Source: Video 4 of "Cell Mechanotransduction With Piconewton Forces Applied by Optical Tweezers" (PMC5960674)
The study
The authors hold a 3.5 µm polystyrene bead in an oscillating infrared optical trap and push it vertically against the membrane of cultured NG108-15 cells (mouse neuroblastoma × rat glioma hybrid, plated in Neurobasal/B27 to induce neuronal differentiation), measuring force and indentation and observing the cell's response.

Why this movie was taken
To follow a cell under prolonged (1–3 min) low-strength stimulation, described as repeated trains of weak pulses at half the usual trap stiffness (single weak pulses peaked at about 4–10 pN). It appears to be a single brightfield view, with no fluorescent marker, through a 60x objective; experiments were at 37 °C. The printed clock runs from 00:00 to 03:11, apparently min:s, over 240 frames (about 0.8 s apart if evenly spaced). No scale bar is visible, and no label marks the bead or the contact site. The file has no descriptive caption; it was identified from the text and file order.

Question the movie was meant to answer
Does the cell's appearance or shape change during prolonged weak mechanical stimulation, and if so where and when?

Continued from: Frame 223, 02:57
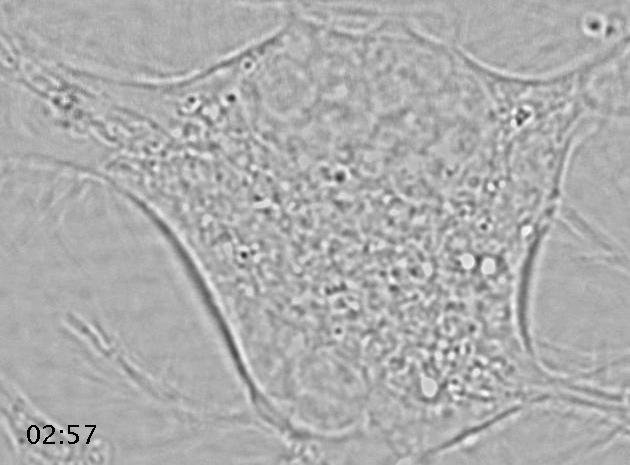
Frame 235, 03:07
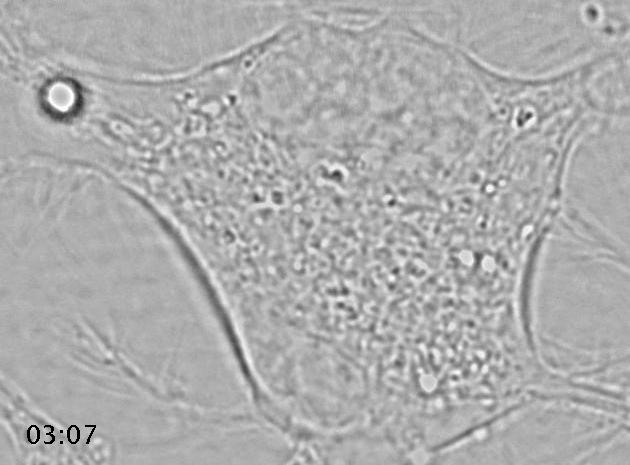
The cell takes a further push cycle without retraction, blebbing or a new deformation at the stimulated process. The bead stays a dark, mottled patch through 03:00, breaks into finer spots by 03:04, then gains a ring at 03:05 and a strong one by 03:07, about 12 s after the last. The smooth edge and fan of fine lines below persist throughout, which further supports a standing edge anchored to the substrate rather than one re-formed by each push.

The process margin on the dome side continues to ease outward, while the process base remains bent toward the long concave margin. The far margin stops advancing. The cell has therefore settled into a slightly different outline from the one it began with.

Beside the bead, several small granules at the base of the process give way to clearer oval, vesicle-like outlines from about 03:02. Organelles could be clustering or fusing, but dark granules in the cell body fade or become ringed and the opposite nucleus-like border weakens over the same seconds, so a focus shift is likelier.

After about three minutes, no shape change can be tied to individual weak pushes; whether the slower movements of the cell body were a delayed response cannot be told from this recording.

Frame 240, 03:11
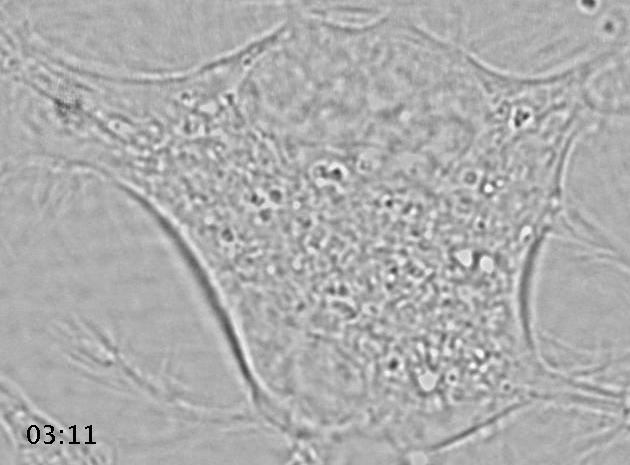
The cell ends the recording still anchored and intact, having taken one more push cycle without a visible shape response at the stimulated process. The bead loses its strong ring within about a second of 03:07 and settles by 03:09 into a dark, mottled patch, about 11 s after the previous loss, so the trap still sets the rhythm. During this fast height change the smooth edge, its fan of fine lines and the oval vesicle-like bodies beside the bead stay in place, with no bleb or retraction.

Granules across the cell body turn darker or ringed, and the lower border of the presumed nucleus sharpens, so a small focus shift is likelier than organelle rearrangement. The former dip in the dome is now a smooth concave scallop between two points, bridged by thin outer lines. That form suggests a membrane edge under tension between local anchors, unconnected to the pushes.

Each weak push left no visible mark, so the cortex and adhesions probably absorbed it; signalling or very small indentations would go undetected here. The cell's larger movements over the three minutes were slow shifts of its body and margins, with no visible link to single pushes.

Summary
This NG108-15 cell stays spread by balancing actomyosin tension, probably concentrated along its inward-curving margins, against adhesions at its corners. The bead sits over the process at its granule-rich corner. Its ring appears 13 times, at irregular 16-28 s intervals until 01:32 and then every 11-13 s, as expected if the trap sets its height. The process never visibly retracts or blebs. The main event is a slow sway of the whole cell body. From about 00:54 the domed margin sinks inward; nucleus and granules follow, the long concave margin bulges outward, and the far margin bows in after 01:17. The displacement reaches about 2 µm by 01:35-01:41, scaled from the bead, while neighbouring cells barely move. The body largely returns by about 02:19. The base of the stimulated process meanwhile bends sideways by more than 1 µm from about 01:40 to 02:10 and mostly stays bent. Part of the dome fails to return and becomes a notch by 02:33, and the far margin moves outward between about 02:33 and 02:57. The thin edge below the bead arches at 00:56 and 01:17, and from about 01:55 runs continuously along the process.

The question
The movie answers partly. The cell's shape does change, and by micrometres: a whole-body shift that is fastest between 01:10 and 01:35, mostly reversed by 02:19, followed by lasting changes at the process base, dome and far margin. None of this keeps time with the bead. The shift began before the 01:04 excursion, ran fastest during the longest gap between visible excursions (01:06-01:32), and reversed smoothly across several 12 s cycles. Thin-edge arches followed only two ring losses. A slow, cumulative response to stimulation is possible, but so is spontaneous contractile movement. There is no unstimulated comparison, contact marker or force trace here. In a companion recording of a rounder cell with a fluorescence readout, the body hardly moved over about three minutes, but cell shape and protocol differed.

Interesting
First, the nucleus, granules and opposite margins move together at up to about 5 µm/min and then return. Spontaneous nuclear movements in rat glioma cells run near 30 µm/h [PMC3972233], far slower, so an asymmetric contraction and relaxation between fixed corners is my best guess. I am confident of the movement and not of its cause. Sham-trapped cells, traction-force and calcium imaging, and myosin inhibition would test it. In other cells, myosin-driven traction alone evokes Piezo1 calcium flickers [PMC6685976], so such a sway could itself produce signals that look like responses to the bead.

Second, the cell may contain two nuclei: a broad smooth area lies beneath the dome, and a rounded, bordered area at the opposite end (clear at 01:10 and 02:19). Failed cytokinesis or cell fusion could explain this. Confidence is moderate; DNA and nuclear-envelope staining would decide.

Third, the dome's notch forms where one stretch of margin stays in while its neighbours move back out, and it ends as a scallop between two points. A cortical tether or new adhesion could hold it. I am fairly confident of the shape, less so of the mechanism. Membrane, actin and adhesion imaging, then laser cutting, could distinguish these.

